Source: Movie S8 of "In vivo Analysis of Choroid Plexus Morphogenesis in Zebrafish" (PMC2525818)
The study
The authors use a GFP enhancer-trap zebrafish line, Gateways (SqET33-E20), to follow formation of the fourth ventricle choroid plexus in living embryos, in normal fish and in mutants affecting Notch or Hedgehog signalling.

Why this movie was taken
It covers the later part of the process in a smu mutant, in which Hedgehog signalling is blocked, for comparison with normal Gateways embryos. GFP (shown in grey/white) marks cells of the tela choroidea, the sheet of choroid plexus precursors in the roof of the fourth ventricle of the hindbrain; the line also labels some other sites, including rhombomere 5 and the roof plate. The view is dorsal, with anterior towards the bottom right. Each frame is a 3D reconstruction of a confocal z-stack, taken every 15 min at 28°C in an anaesthetised embryo held in agarose. The printed label reads 48-70 hpf and the clock runs from 0 to 1320 min. Two consecutive recordings of the same embryo are joined, so the view may jump. Any coloured arrow was added by the authors. No scale bar is shown.

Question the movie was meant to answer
How do the number, shape, arrangement and fate of the GFP-positive cells in the hindbrain roof change over this period when Hedgehog signalling is blocked?

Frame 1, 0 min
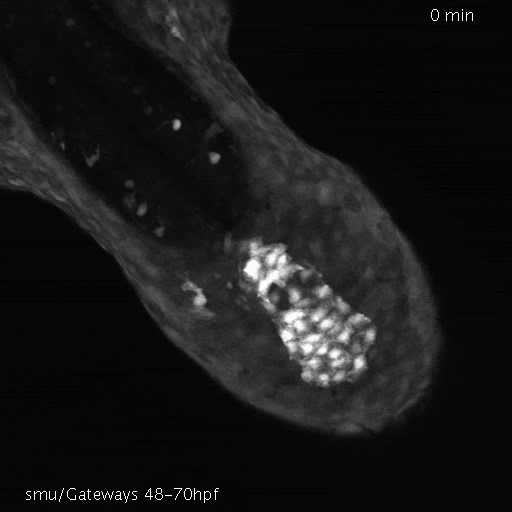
The tela choroidea is a thin epithelial sheet roofing the fourth ventricle. In normal fish, it gains cells from the rhombic lips, the dorsal edges of the hindbrain, and then coalesces toward the midline into the compact choroid plexus, an epithelium that secretes cerebrospinal fluid and forms part of the blood–CSF barrier. The smu mutation disables Smoothened, the membrane protein that relays Hedgehog signals, so this recording tests whether roof cells can be recruited, survive and rearrange without that pathway.

At the start, the mutant has already specified a roof sheet: roughly 40 GFP-positive cells form one coherent, elongated patch, so initial marker expression does not require Hedgehog signalling through Smoothened. Anteriorly, the cells are closely packed and fairly regular, as expected of an intact epithelium. Posteriorly, the sheet narrows and becomes uneven, with very bright, irregular cells beside dark patches containing only dim cells. Those patches could be GFP-low cells or places where cells have been lost; one frame cannot decide. Isolated labelled cells lie posterior and lateral to the sheet, and their identity is uncertain. The sheet has not yet condensed, so the coming hours should show whether it gains cells, compacts or breaks down.

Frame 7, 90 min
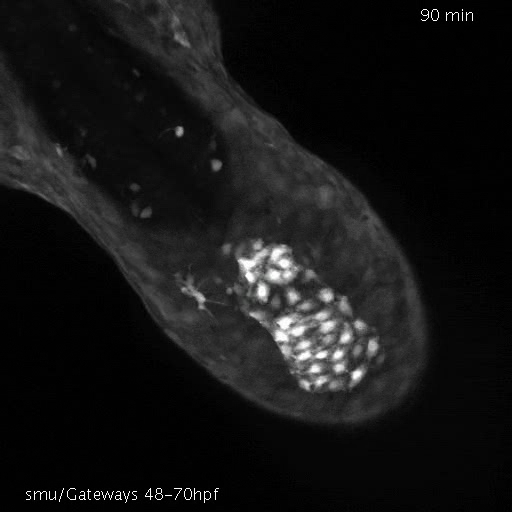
Over these 90 minutes the mutant roof keeps its cells together but does not condense. The anterior cells hold much the same arrangement and become more distinct, with darker borders between them. This suggests slight flattening or spreading, and nothing here points to wholesale cell loss. The sheet broadens a little at its middle, the opposite of coalescing toward the midline.

The posterior cells are more mobile: the bright, irregular group loosens and reshuffles, and individual bodies become easier to resolve. The dark patches raised earlier now look mostly like GFP-low cells, because dim oval bodies persist inside them in place while their neighbours shift. Lower enhancer activity is a likely cause, though some may lie deeper. Small, dim bodies along the posterior margin could be weakly labelled cells or fragments.

Lateral to the sheet, the isolated cell stays put but extends long, branched processes, so it is alive and unlike its epithelial neighbours. Its identity remains uncertain.

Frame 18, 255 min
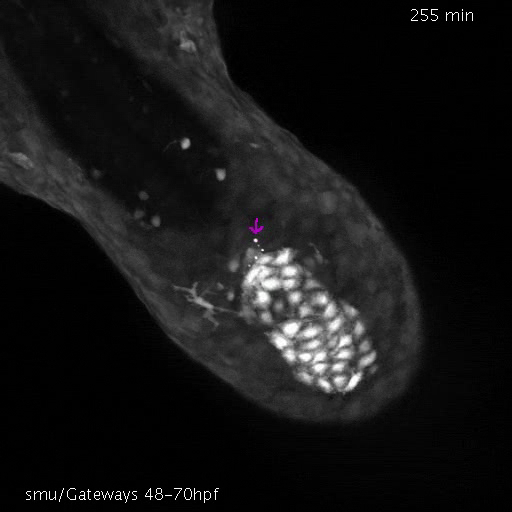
A cell at the posterior margin of the mutant roof dies, probably by apoptosis. At 180 min the authors' arrow marks a dim but intact-looking cell. By 195 min a small, intensely bright clump occupies that spot, by 210 min it is splitting, and by 225 min only separate GFP-bright dots remain, still present at 255 min. This fits a shrinking cell concentrating its GFP before breaking into apoptotic bodies. A cell at the anterior corner also carries bright specks at 180–195 min, but it is smooth and intact by 210 min, so it survives. Lost Hedgehog survival signalling could contribute to the one death, though one death cannot show that.

The surrounding sheet remains intact. Posterior cells reshuffle into a tighter, more regular array, and the dim region shrinks to a small pocket as brighter cells close in or raise their GFP. This is local packing, with little overall narrowing toward the midline and no clear net gain of cells. The isolated branched cell remodels its processes, one reaching toward the sheet; nothing shows it engulfing the debris.

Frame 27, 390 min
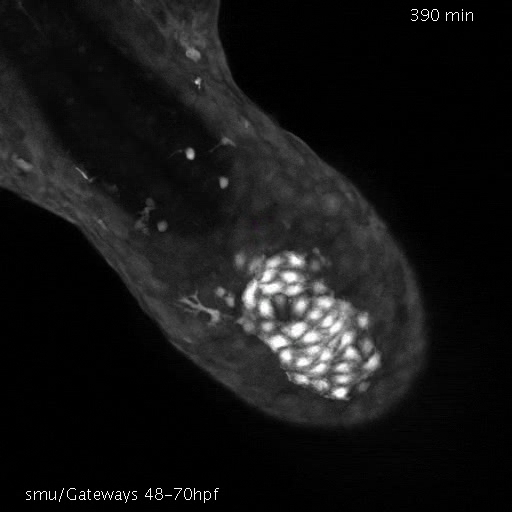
The mutant roof clears the remains of the dead cell while the sheet stays intact. Only a couple of GFP-bright dots persist at 270 min, and none are visible by 300 min, so debris disappears within about 45 minutes. Neighbouring epithelial cells or a phagocyte may have engulfed it, or it may have drifted away. The branched cell holds its position and shows no visible uptake.

The living cells keep rearranging locally. Around the posterior dim pocket, bright cells form a ring-like arrangement, but the pocket does not close: it darkens and widens slightly around 330–360 min, with a dim, elongated body still inside. The earlier shrinkage was therefore not steady closure. Anteriorly, the elongated cell at the edge loses its distinct shape by 330 min as neighbours shift, without leaving fragments, so this looks like rearrangement rather than another death.

The sheet widens by roughly a tenth while keeping its length, so it spreads sideways instead of condensing. The count of resolvable bright cells rises at most slightly, so looser packing and marginal cells becoming brighter are better explanations than strong recruitment. Without Smoothened, the roof cells can still hold together and exchange places, at least over this interval.

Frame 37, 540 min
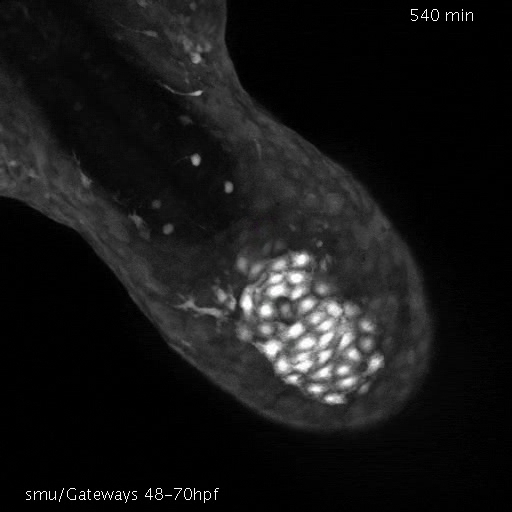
The mutant roof spreads sideways and does not condense. Its length holds, but it widens by roughly another tenth, somewhat more than the head around it. I see no clear entry of new cells or whole-cell loss. Individual GFP-positive bodies become rounder and better separated, especially around the posterior pocket and along one lateral edge, where several dimmer cells stand out. Flattening and looser packing would widen the sheet in this way; late enhancer activity in edge cells, or slow recruitment, could add to it.

The posterior pocket opens slightly around 420–435 min, then narrows by 540 min around a rounded, dim body. That body's persistence strengthens the view that the pocket holds a GFP-low cell, not a gap left by death. A small GFP-bright dot just beyond the posterior margin is already present at 390 min as the bright end of a thin, beaded body; it stands apart from about 450 min. It may be a piece shed by a thin cell or the retracted body of a separate small cell; no sheet cell is seen breaking up to form it.

The branched cell draws its processes into a longer, less branched shape, while the small labelled bodies between it and the sheet become brighter and more irregular. Contact or engulfment is not resolved.

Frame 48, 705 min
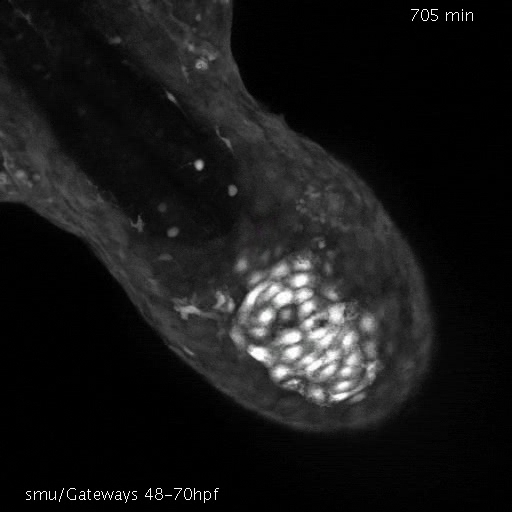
The mutant roof still does not condense. Its posterior half broadens by about a fifth, its anterior cells begin to align, and some edge cells start to look unhealthy. Along the posterior-lateral edge, a cell stretches into a thin arc around the ring of bright cells, most strongly by 630–645 min, then shortens and thickens by 705 min. From about 600 min, cells in the anterior sheet tilt into slanted rows running roughly across the head. This could reflect tension in the sheet or crowding within it.

The posterior pocket persists with its dim body inside. A dark crescent in the mid-sheet at 570 min is gone by 585 min; another small gap appears nearby at 705 min. These brief gaps could be junctions opening and resealing, or an unlabelled cell slipping between labelled ones.

From about 645 min, the posterior tip becomes granular, and by 705 min mottled patches also mark the lateral and anterior margins. These may be early blebbing or fragmentation, but no death is yet clear. Outside the sheet, the small bodies beside the branched cell resemble a second irregular cell, and a granular patch of label emerges on the opposite side of the roof by 645–705 min. Label on both sides suggests rhombomere 5, which the line also marks, rather than debris.

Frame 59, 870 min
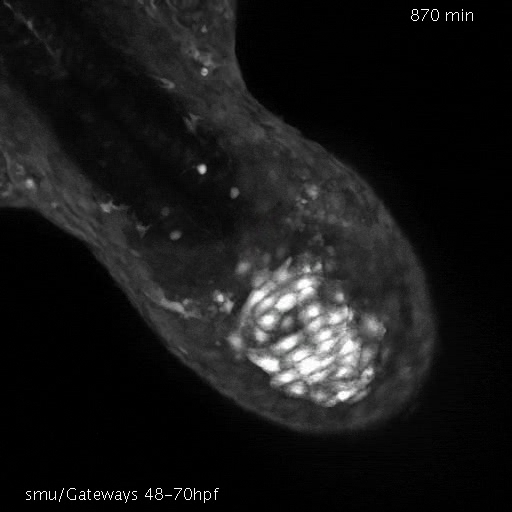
The mutant roof cells change shape together rather than condensing. The alignment already under way in the anterior sheet now extends through the middle and posterior cells: many rounded cells become spindle-shaped and pack into parallel rows, their long axes running roughly across the head. The shared direction suggests tension across the roof, perhaps as the brain beneath grows, or an active planar alignment. Yet the sheet barely narrows or shortens, so the alignment is not yet producing convergence.

Dark gaps come and go at changing places. The mid-sheet gap of 705 min is replaced at 720 min by a sharp slit beside the posterior pocket, which is gone by 735 min; a round hole then lies two or three cells away until 765 min. A cleft that splits the posterior cells at 810 min is gone by 825 min. Junctions may be giving and recovering, but an unlabelled cell moving through the sheet would look similar. The posterior pocket keeps its dim body.

The granular anterior patch smooths out, weakening the case for cell death there. At the posterior tip, the outermost bright cell dims into a mottled remnant, perhaps a slow loss, though no apoptotic dots are shed. Outside the sheet, the first branched cell becomes long and thin; its neighbour becomes a cluster of GFP-bright beads.

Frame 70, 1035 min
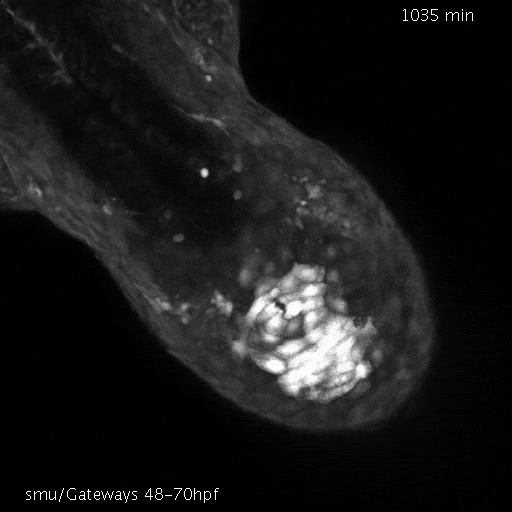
The mutant roof begins to condense, mainly along the head. The sheet shortens by about 12% over this interval, chiefly because its posterior edge draws forward, while its width hardly changes. More distant landmarks shift far less, so head tilt is not enough to explain it. In its anterior half, from about 930 min, the spindle-shaped cells press into a dense, bright band running across the head, and by 1035 min many of their borders are lost. Closer packing or overlap probably contributes, though higher GFP and signal saturation would also blur borders. A notch deepens in one lateral edge between this block and the looser posterior cells. The packing is uneven, with no clear recruitment and no narrowing onto the midline.

Posteriorly, the mottled remnant at the tip disappears and a smoother group of broad cells forms the edge, so loss of a tip cell remains possible and could account for part of the shortening. The ring persists, and its dim body now fills more of the pocket with an angular outline, as a cell wedged between neighbours would. A sharp dark cleft appears beside it at 1035 min, perhaps a junction giving way or an unlabelled cell passing; no debris marks a death.

The first branched cell outside the sheet becomes fainter and broken into clumps, so its survival is now uncertain.

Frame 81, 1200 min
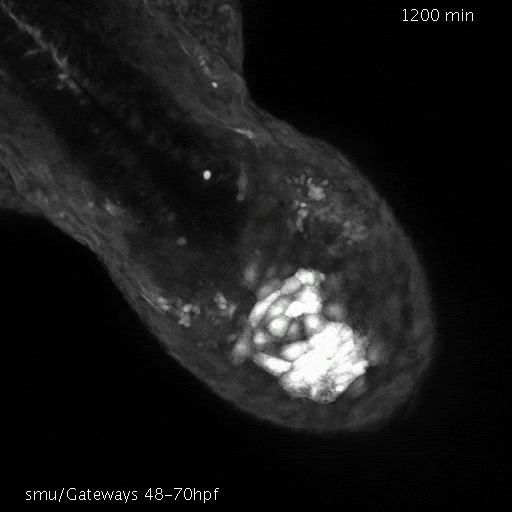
The mutant roof now divides into two differently packed regions, still without converging on the midline. Anteriorly, the spindle cells merge into a denser, smoother-edged block. The ragged lateral projection beside the notch retracts or fades by about 1110 min, leaving no obvious debris. Crowding, overlap or thickening could underlie this, but saturated GFP also hides borders, so stacking is not proven. The block's anterior rim turns dim and mottled by 1200 min, without a clear death.

Posteriorly, the ring cells round up and stand apart, while long cells still arc around the outer edge. The cleft at 1035 min is gone by 1050 min, and another beside the pocket's dim cell at 1140 min is gone by 1155 min. Each lasts a single 15 min step, which suits either a brief loss of contact or an unlabelled cell passing between its neighbours; nothing here measures tension. Overall length and breadth change by only a few per cent, so the shortening has slowed, and no recruitment is clear.

Outside the sheet, the beaded lateral clusters persist, so their clumping need not mean death. Farther back, a line of cells with side branches brightens along the midline, probably roof plate, which the line also labels. A faint body just posterior to the roof elongates, suggesting a separate living cell, identity unknown.

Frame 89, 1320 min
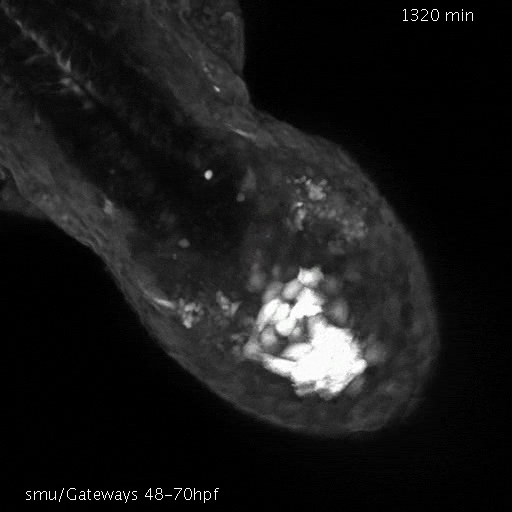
The mutant roof ends the recording alive and cohesive, only partly condensed and still in two parts. The anterior block becomes an almost unbroken mass of GFP signal with a serrated front edge, and this half narrows by about a tenth, the first hint of convergence across the head. Its mottled rim largely fills in or draws back without shedding debris, which weakens the case for death there, although saturation hides individual borders.

The posterior cells keep exchanging places. The long outer arc breaks up into shorter, plumper cells, while bright inner cells press into a chain. One small bright ring cell gives way to a broader, dimmer body, through swelling, GFP loss or a neighbour moving in. A new cleft opens by 1320 min. Dim cells at the margins enlarge or elongate, but late, weak reporter expression could explain them as well as recruitment.

Over 22 hours, then, survival and local rearrangement persist without Smoothened. The sheet ends about a quarter shorter along the head than it began, so some coalescence occurs, but the posterior half does not join the dense block and sustained recruitment is not evident. Whether Hedgehog acts on these cells directly or through surrounding brain tissue remains open.

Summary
The tela choroidea is the epithelial roof of the fourth ventricle. In normal fish it recruits cells and coalesces into the choroid plexus. In this smu mutant, about 40 GFP-positive cells already form a coherent sheet at 0 min, so initial marker expression does not require zygotic Smoothened. One posterior-margin cell, probably apoptotic, breaks up between 195 and 225 min, and its debris is gone by 300 min. For about 10 hours the other cells hold together, rearrange locally and spread sideways, more than the head itself widens. From about 600 to 870 min, cells elongate into parallel rows across the head. The sheet then shortens, mainly from 870 to 1035 min, as its posterior edge draws forward; it ends about a quarter shorter than it began and wider. The anterior half becomes a dense band by 1035 min and an almost unbroken bright block by 1320 min, while the posterior cells remain loose, rounded and unevenly labelled. Distant landmarks move little during the shortening and I find no view jump, so tilt is a minor factor; loss of a dimming cell at the posterior tip may contribute.

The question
The movie answers partly. Number: roughly 40–50 bright cells through 705 min, with at most a slight rise; saturation prevents counting later. A normal embryo from the same study shows about twice as many at this stage. Dim marginal cells could be recruits or late expressers. Shape and arrangement: compact cells (0, 255 min) become spindles (870 min), then a dense anterior block with loose posterior cells (1035, 1320 min). The normal embryo also coalesces mainly by shortening, by about a third with little change in width, and this line's cells are described as moving along the anterior–posterior axis [PMC2528000]. Coalescence in the mutant is therefore smaller and uneven rather than absent. Fate: one death is convincing (180–255 min), and most cells appear to persist, but without lineage tracking or a differentiation marker their final identity is unknown. Attributing the defect to lost Hedgehog signalling needs more mutants and siblings.

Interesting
1. Anterior cells align before their region becomes dense (600–1035 min). Tension across the roof might orient them and promote stacking. The sequence is fairly certain, the cause is not. Laser cuts along and across the rows would test tension; membrane and nuclear labels at lower gain would separate stacking from brighter GFP.

2. Dark clefts appear at changing sites in the sheet, often for a single 15 min step. Adhesion may yield and recover, or an unlabelled cell, perhaps pigmented or phagocytic, may pass through. The clefts are clear, but junction opening is a guess. A junction reporter, faster imaging, transmitted light and a macrophage marker would test this.

3. A branched cell lies beside the roof from the start, and granular label flanks it on both sides by 705 min. The line labels migratory microglia [PMC5770639], which could explain the branched cell, and rhombomere 5, which probably explains the paired label, since normal embryos show it too. Their presence is certain, their identity is not. Macrophage, pigment-cell and rhombomere 5 reporters would distinguish these.

